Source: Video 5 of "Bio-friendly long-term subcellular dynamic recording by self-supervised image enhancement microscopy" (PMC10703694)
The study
The authors present DeepSeMi, a self-supervised denoising method, and test it on low-light fluorescence recordings of living cells and organisms.

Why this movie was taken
To compare raw and denoised views of migrating cells and the small extracellular structures associated with migration. The cells are probably cultured L929 cells expressing TOM20-GFP (mitochondria; presumably green) and TSPAN4-mCherry (used for migrasomes; presumably yellow); no colour key is printed. No treatment is stated. Left: raw confocal recording; right: same field after DeepSeMi. Acquisition was at 2 frames per second; the clock (frame number, seconds) runs from 0 to 43,100 s, played at ×1400, so distinct movie frames are about 140 s apart. The view is wide at the start and magnified at the end. The bar is labelled 20 µm in both views; its accuracy in the magnified view is uncertain.

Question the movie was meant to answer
What can be seen of the cells and surrounding extracellular structures over time, and how do raw and denoised views compare?

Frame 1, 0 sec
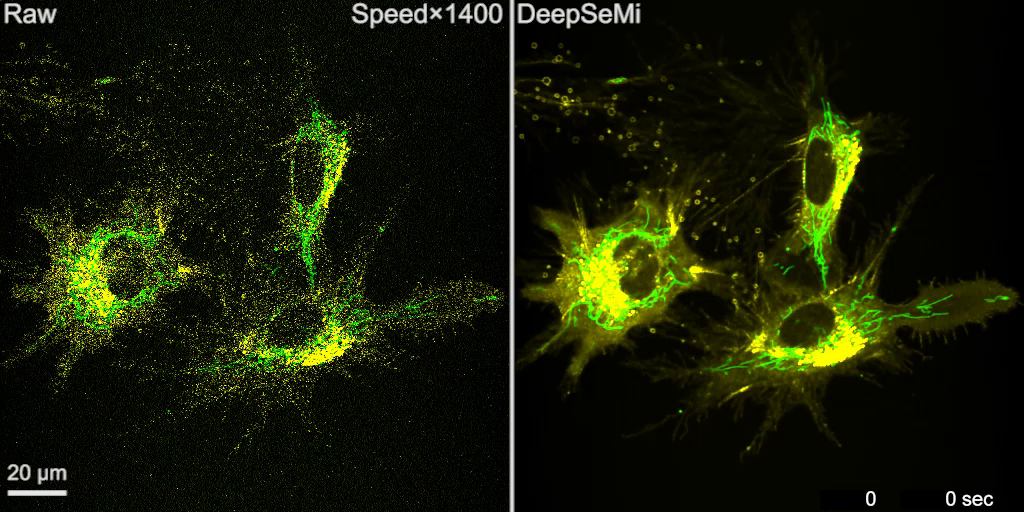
These are probably L929 fibroblasts, which crawl by extending adherent protrusions at the front and pulling in the rear. In migrating cells generally, the retreating edge draws out thin membrane tubes, called retraction fibres, and the tetraspanin TSPAN4 helps fibre membrane swell into migrasomes, vesicles that are left behind. TSPAN4-mCherry presumably marks plasma membrane, endolysosomes and these remnants, while TOM20-GFP marks the mitochondrial outer membrane. Twelve hours of recording should show how the cells move and what they leave behind, provided the dim light spares them and denoising recovers the faint membrane.

Three spread cells are in view, each with a nucleus excluding both markers and a dense TSPAN4 cluster beside it, probably endolysosomes. Their mitochondria are mostly long, separate tubules, which argues against severe stress. The lower cell sends out a broad arm fringed with fine spikes, with mitochondria aligned along it, probably on microtubules; one frame cannot say whether it is advancing or retracting. Hollow TSPAN4 rings and thin strands lie outside the cell bodies, mostly above the left cell, probably migrasomes and fibres from earlier passage. Among them, a short body carrying TOM20 sits on a straight strand with no cell attached in view, probably a piece of an earlier cell's tail that kept its mitochondria. The raw view shows mitochondria and perinuclear clusters, but most rings and spikes become legible only after denoising, so the faintest depend on that reconstruction.

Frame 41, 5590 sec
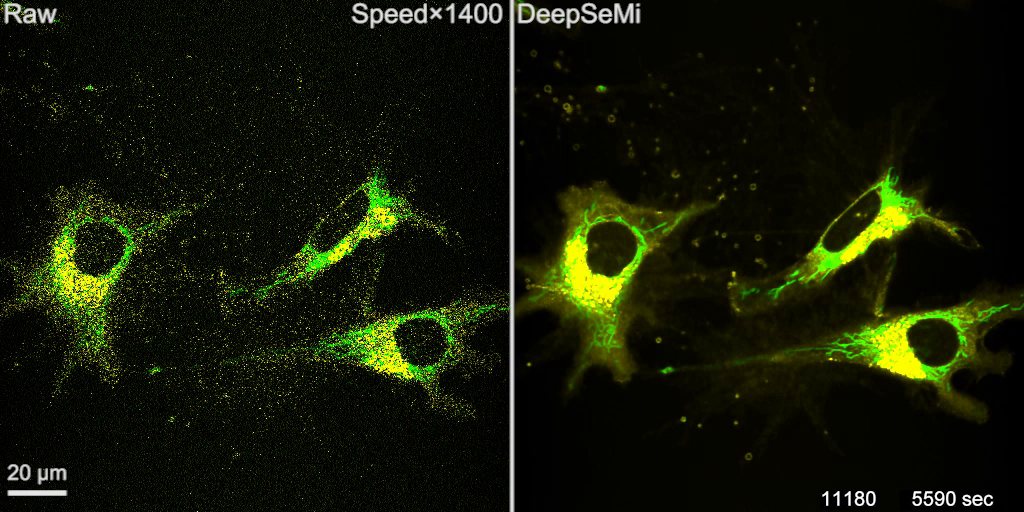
The lower cell is migrating persistently. Its arm lengthened past the field edge by 1110 s, so it was advancing at the start, and the nucleus then followed for about 45 µm. The rear narrowed into a long tail, and by 2790 s the TSPAN4 cluster lay behind the nucleus. This is probably actin-driven extension ahead and myosin contraction behind, with rear adhesions releasing slowly. A mitochondrial patch remains at the tail's far end; whether it will be shed is unclear. A few TSPAN4 rings sit where the lower spikes had been, probably new migrasomes.

The upper cell repolarised instead: it withdrew its lower extension by 1110 s, then stretched along a new diagonal axis, its nucleus elongating too. The left cell moved little, exchanging spiky margins for fewer arms that mitochondria entered.

Many older rings between the cells hold position, so they are probably anchored to the substrate. The oldest remnants, above the left cell, are being lost: strands vanish, many rings dim, and even the raw TSPAN4 signal there falls by about four-fifths, although a small early shift of the field could have taken some out of focus. The mitochondria-bearing body among them persists, drawn up from an elongated to a compact shape. The strand joining the upper and left cells faded, through breakage or bleaching. Mitochondria stay tubular, suggesting the cells tolerate the light.

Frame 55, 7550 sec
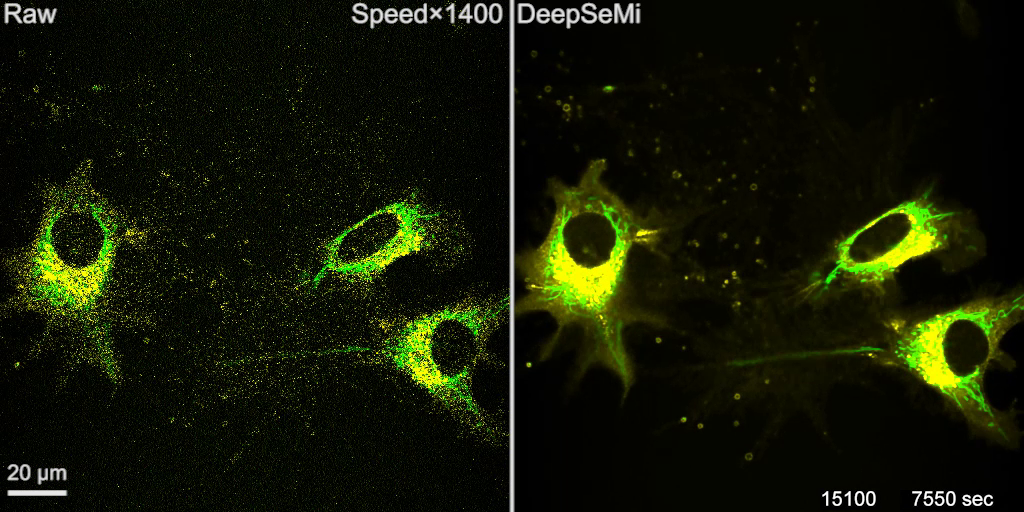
The upper cell has turned polarity into locomotion. Its thin outer process withdrew by 5870 s, and a broad lamella fanned out on that side by 6710 s. The long opposite tail was then pulled in by 7270 s, leaving fine TSPAN4 strands behind the shortened rear, probably retraction fibres. Its nucleus moved about 10 µm and became rounder, consistent with released tension.

The lower cell keeps migrating. Mitochondria entered its forward lobe by 6150 s, while its TSPAN4 cluster still trails. The tail's mitochondrial patch was not visibly shed: it moved bodyward, and the tail now holds a long mitochondrial strand, perhaps including it, separated by a gap from the network in the body.

The left cell withdrew its mitochondria-filled side arm, leaving bright TSPAN4 projections there, and extended a narrow one.

The strand between the upper and left cells is visible again at 5870–6710 s, so its earlier fading was probably not permanent breakage or bleaching; it disappears as the upper tail retracts.

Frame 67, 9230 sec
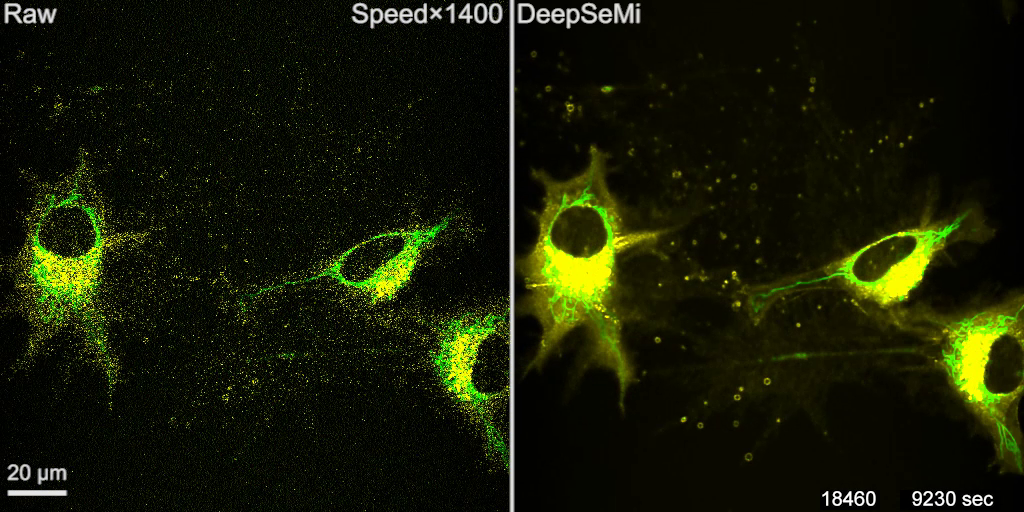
The upper cell has lost its single front, so my reading of sustained locomotion was premature. From 7830 s it pushed a new arm out of its shortened rear, roughly back along its former tail, where the fine TSPAN4 strands lay; these may have guided the extension. Mitochondria followed, forming a long strand by 8670 s. The opposite lamella meanwhile collapsed, leaving spiky TSPAN4 strands, probably retraction fibres, and only a small lamella had reformed by 9230 s. Two competing protrusions fit the stretched nucleus and small net movement.

The lower cell advanced about another 15 µm. Its tail strand briefly met the body network near 7830 s, then thinned to one short mitochondrial patch some 40 µm behind. Mitochondria nearer the body were probably pulled in; the patch looks stranded but remains on a thin TSPAN4 tail.

The left cell's narrow projection lengthened while its body stayed put. TSPAN4 dots beyond the upper cell became clearer, through migrasome growth or the brighter denoised signal.

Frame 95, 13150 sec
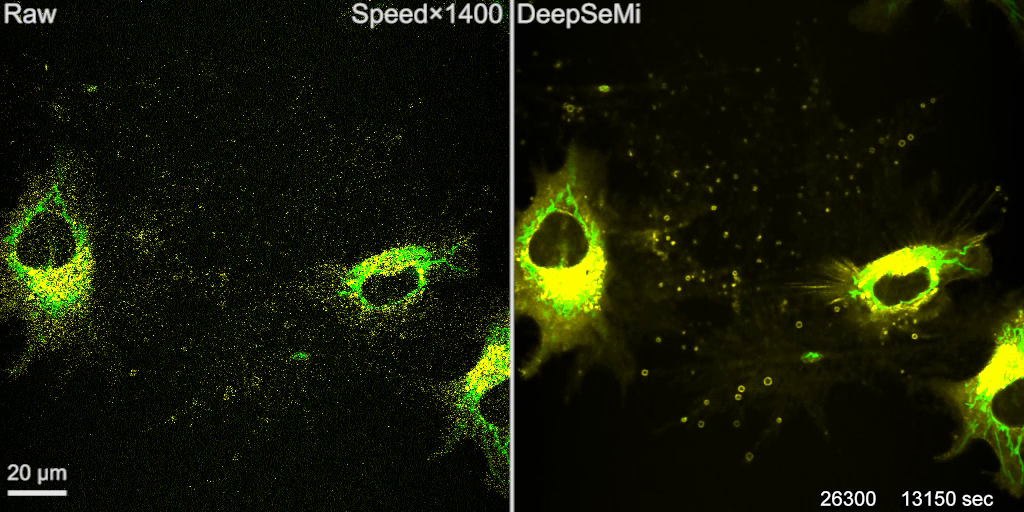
The upper cell's two fronts ended their tug-of-war in collapse. They stretched it furthest at 10,070–10,350 s, to about 110 µm from tip to tip. The nucleus was already creasing at 10,350 s, and by 10,910 s the outer front had retracted to a fan of straight TSPAN4 strands. These strands are probably retraction fibres, still anchored where the edge had adhered. The inner arm's mitochondrial strand was briefly left apart from the body at 10,910 s, but a lobe reached it by 11,190 s and took it back before this arm also collapsed to strands by 12,030 s. The nucleus appeared split at 10,910–11,750 s but was whole and notched by 13,150 s, so it probably folded, or organelles overlay it, rather than dividing. The TSPAN4 cluster ended on its opposite side, and a small lamella carrying mitochondria has reformed.

The lower cell turned, its nucleus shifting about 14 µm sideways. The stranded mitochondrial patch crept bodyward until about 12,310 s, then stopped and became compact. With no connecting tail now visible, it was probably severed, although a thread too faint to recover remains possible.

The left cell's narrow projection broke down by 11,190 s, leaving TSPAN4 dots and rings, probably migrasomes. It then withdrew its lower arms, and its nucleus moved about 7 µm away.

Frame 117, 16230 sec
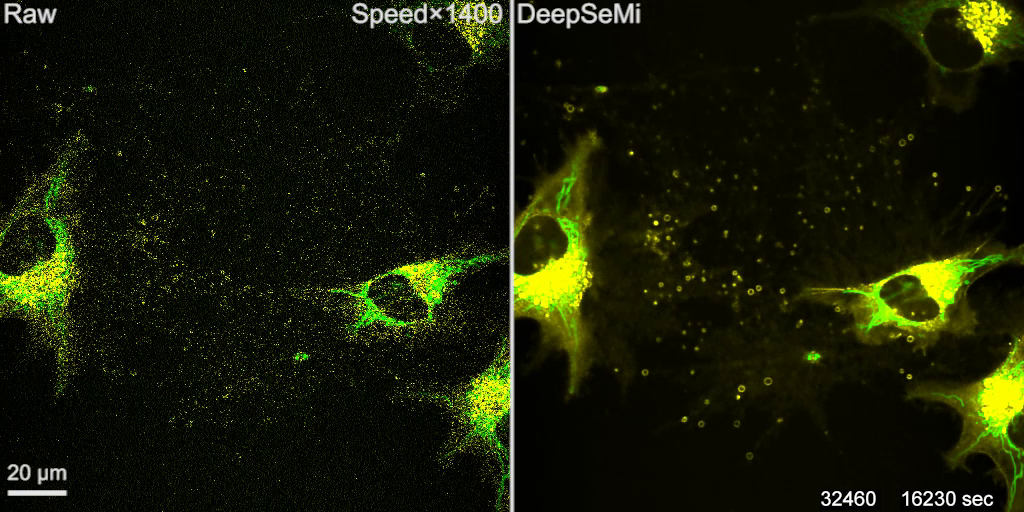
The upper cell is repolarising along its old axis, reusing ground where it left adhesions. Its outer arm lengthened to the field edge with mitochondria inside, while from 13,990 s a lamella grew along the inner fan of TSPAN4 strands. By 15,670 s that lamella had narrowed to a process, which mitochondria then entered. The strands may have guided it. The TSPAN4 cluster shifted to the outer side, yet the nucleus moved only about 5 µm, so neither end has won. It stays whole but creased, which supports folding over division.

The outer strands faded, with rings now visible where they had run, consistent with retraction fibres breaking down and leaving migrasomes.

The left cell drew out into a spindle, mitochondria entering both arms, as its nucleus moved another 8 µm away. The lower cell's nucleus left view, and a new cell migrated in above the upper one.

The stranded mitochondrial patch stayed put while its parent moved, strengthening the case that it was severed.

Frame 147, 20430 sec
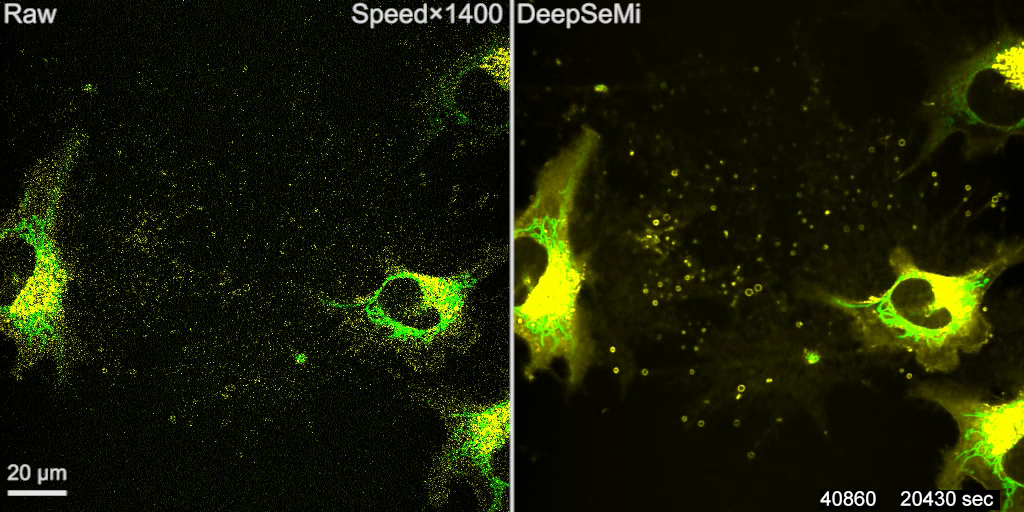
The upper cell is still caught between competing protrusions, and neither has become a stable front. Its inner arm, still only a thin process at 16,790 s, took up mitochondria by 18,470 s; by 19,030–19,590 s long tubules ran along most of it, probably on microtubules. The outer arm lost most of its mitochondria over the same time, so organelles shifted toward the inner side, though short pieces still appeared in it up to 20,150 s. By 20,430 s most inner-arm tubules had drawn back toward the body, and short lamellar lobes pushed out elsewhere. Its nucleus moved only about 4 µm and now has a deep notch filled by the TSPAN4 cluster, so crowded organelles probably indent it, which further weakens the division reading.

The top cell migrated persistently: its nucleus moved about 25 µm, and a tapering process now trails to one side. The left cell's nucleus is leaving view, and mitochondria have withdrawn from its upper arm.

The stranded mitochondrial patch stayed fixed and compact, as expected of a severed remnant. Most rings also held position, though one large ring below it shrank to a dot, perhaps by deflating or rupturing.

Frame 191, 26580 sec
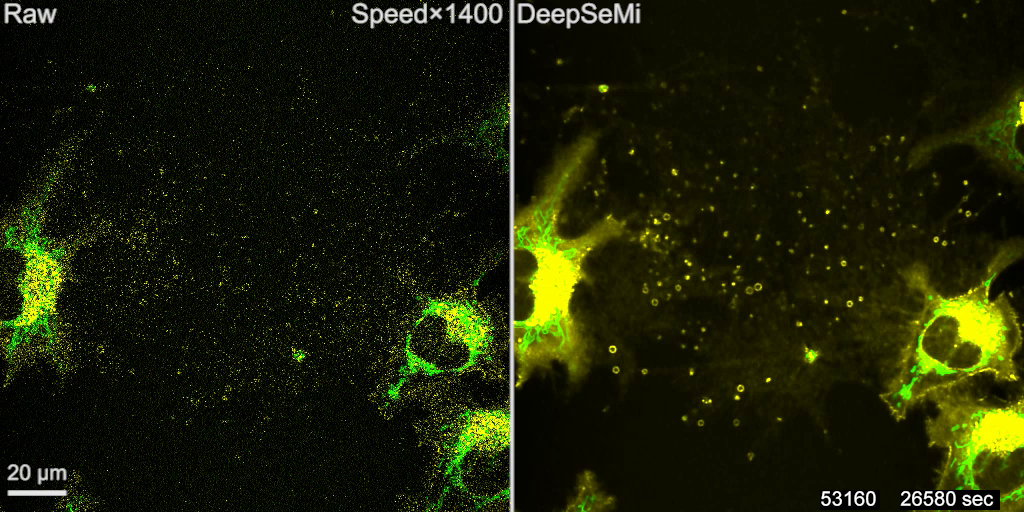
The upper cell has broken its stalemate. It gave up the inner arm by 22,380 s and advanced on a broad lamella at right angles to its old axis. The nucleus moved about 16 µm, mostly between 21,270 and 24,620 s, and TSPAN4 strands fringed the abandoned side by 23,500 s, probably retraction fibres. Mitochondria entered one lobe from 24,620 s as it narrowed into a pointed process, while the margin facing the lower cell became concave. Contact between the two cells may be redirecting the front, though concavity could simply reflect contraction. The nucleus stays whole.

The lower cell moved back into view and withdrew its broad forward lobe. The top cell's nucleus is leaving. A further cell has pushed a lobe carrying mitochondria into the field below the left cell since about 24,600 s.

The left cell's nucleus has lingered at the field edge. Mitochondria refilled its upper arm by 23,500 s, then withdrew; by 26,580 s a new side arm reached the old ring cluster, without visible uptake.

The stranded mitochondrial patch and most rings hold position.

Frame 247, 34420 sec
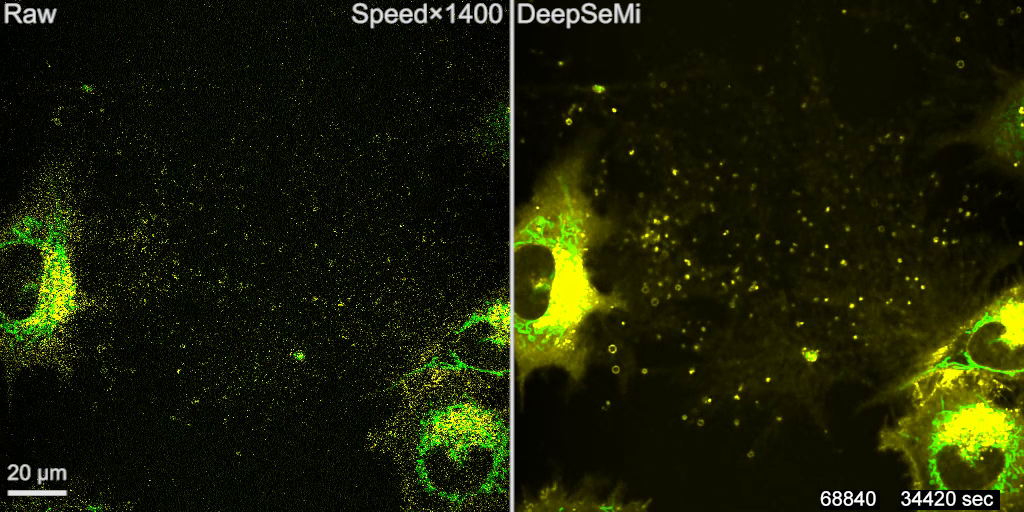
The upper cell has reversed again. The pointed, mitochondria-filled process from the last note became its tail, not a lasting front. Two lobes on the opposite side spread at 27,980 s but collapsed by 29,100 s. The nucleus then moved about 16 µm away from the process, mostly after 30,500 s, while the process thinned to a spike and its mitochondria drew bodyward by 34,420 s. Whatever now leads it is out of view.

The lower cell moved the other way, its spiky lamella spreading into ground beside that tail. TSPAN4 accumulated along their facing margins, ending as bright patches and beaded strands. These are probably overlapping membranes or retraction fibres, and the opposite motion fits contact repulsion without proving it.

The left cell shortened its upper arm and lost its side arm as its nucleus returned. A ring and dots beyond the retreating arm are probably new migrasomes. The cell below it keeps extending and withdrawing spiky lobes with mitochondria, but its body never enters view.

Several old rings became dots in place while neighbours stayed hollow, so deflation or rupture is likelier than focus drift. The stranded mitochondrial patch persists.

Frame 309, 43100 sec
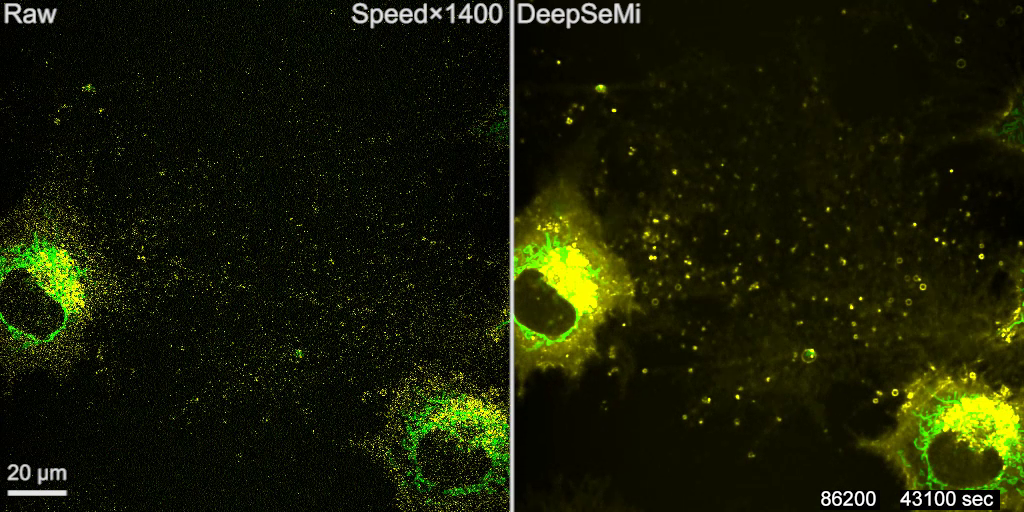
The stranded mitochondrial patch has changed at last. Still compact at 42,820 s, it is a hollow TSPAN4 ring about 5 µm across around a smaller mitochondrial signal by 43,100 s. The remnant is therefore probably membrane-enclosed and has swollen, perhaps as osmotic control failed. Migrasomes can carry mitochondria in other work [PMC9023195], but this one came from a severed tail. Its ring is legible by eye only after denoising. The older mitochondria-bearing body above the left cell, present since the first frame, stays compact, so this failure is local.

The upper cell completed its retreat, its nucleus leaving view by 40,300 s; a mitochondria-bearing margin remains at the edge. The bright contact patches dispersed as the cells parted, and rings and dots lay along the lower cell's facing margin from 40,300 s. This supports overlapping membranes or retraction fibres leaving migrasomes. The lower cell's nucleus barely moved. The cell below the left cell withdrew by 36,940 s.

The left cell broadened, its nucleus moving about 8 µm and turning oblique as the TSPAN4 cluster shifted around it. Two old rings nearby collapsed in place, one between 38,900 and 39,460 s and the other between 41,700 and 42,260 s, each leaving small TSPAN4 fragments where it lay. Membrane therefore stayed while the lumen was lost, which fits rupture or deflation better than detachment. Tubular mitochondria still argue against severe light damage.

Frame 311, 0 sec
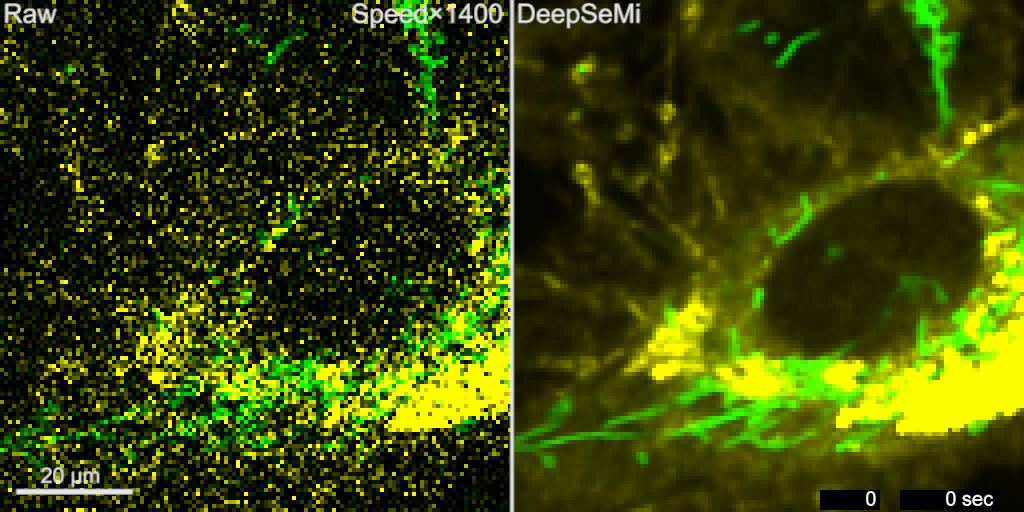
The system has not moved on: the clock restarts at 0 s with a magnified view, so differences from the previous frame are not biological changes. The main cell is the lower cell of the first note, seen from its nucleus back over its rear margin and the ground behind; its advancing arm lies outside this crop. The cell entering above is the wide view's upper cell.

The main cell's mitochondria run into a rear extension as long, roughly parallel tubules, probably along microtubules. Dense TSPAN4 beside the nucleus is probably endolysosomal; a smaller cluster lies where thin strands leave the margin, and could be vesicles or folded membrane. Beads and ring-like swellings sit along or near some strands, the arrangement expected of migrasomes on retraction fibres. One frame cannot show whether this edge is retracting, and filopodia would also be thin and straight.

The raw view supports the clusters, thicker mitochondria and some beads; most fine strands depend on denoising. The view is enlarged fourfold while its bar only doubles in length, so the printed bar makes everything twice too large: by it the nucleus would be nearly 40 µm long, by the wide view's bar about half that.

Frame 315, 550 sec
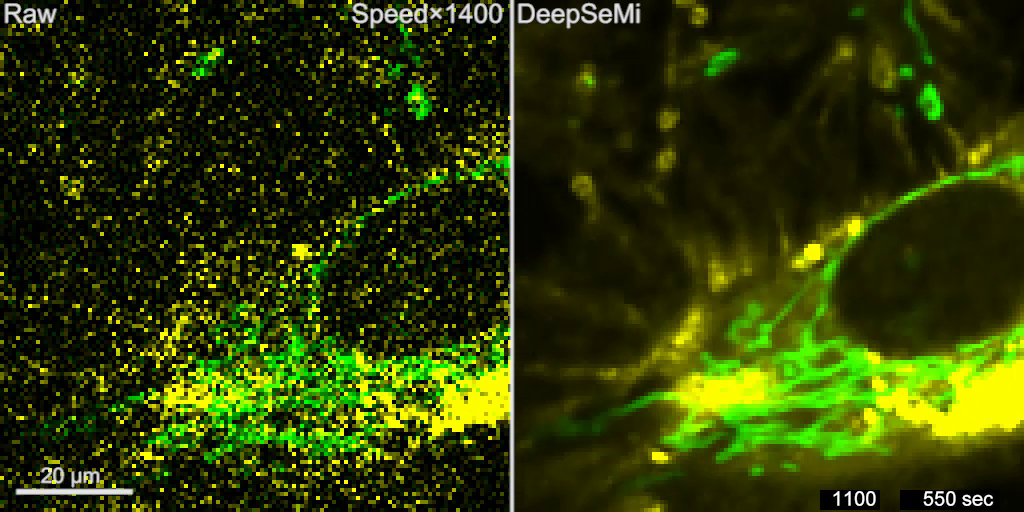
The main cell is now clearly moving away from its spiky margin. Its nucleus barely shifts by 270 s, then moves about a third of its own length, so traction was probably released or overcome suddenly. Mitochondria largely leave the far end of the rear extension and form a dense tubular network behind the nucleus. This extension therefore behaves as a retracting rear, opposite the advancing arm that leads the cell beyond this crop.

The spiky side also retreats: its TSPAN4 cluster gives way to a concave rim with strands radiating outward, favouring retraction fibres over filopodia.

The neighbour above withdraws too. Its mitochondrial bundle coils by 270 s, then leaves a thin strand and a compact clump, while TSPAN4 strands and ring-like swellings become visible across the vacated ground. These are probably retraction fibres and migrasomes, newly formed or merely uncovered. Outlying rings hold position, consistent with anchoring to the substrate.

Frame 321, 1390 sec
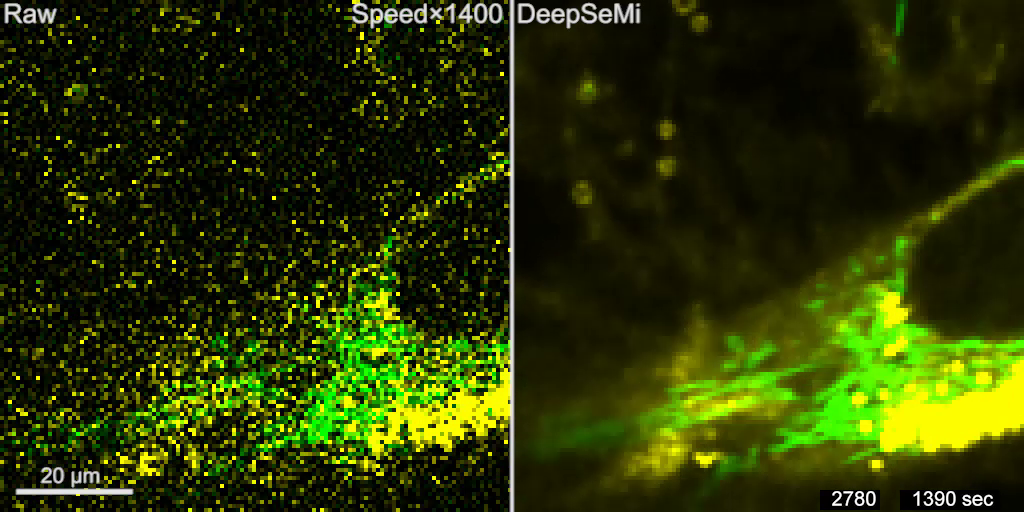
The main cell keeps drawing away from its spiky margin, now at a steadier pace: the nucleus advances in every interval rather than in one jump, suggesting that rear adhesions are being released progressively. Mitochondria gather behind the nucleus, yet parallel tubules still extend along the tail, so my earlier note overstated how far the rear extension had emptied. The tail's TSPAN4 cluster thins to a streak between those tubules by 1390 s, while discrete TSPAN4 bodies build up against the nucleus; endolysosomes probably moved bodyward, though vesicles were not tracked.

The strands radiating from the concave rim fade, as does the strand beside the paired rings, yet the rings stay put. This fits retraction fibres breaking and leaving anchored migrasomes, although focus loss could also hide strands. One outlying ring carries TOM20 signal, possibly mitochondrial material as seen in migrasomes elsewhere.

The neighbour's mitochondrial clumps are gone by 830 s; a mitochondrial strand and TSPAN4 membrane re-enter by 1390 s, probably a renewed protrusion.

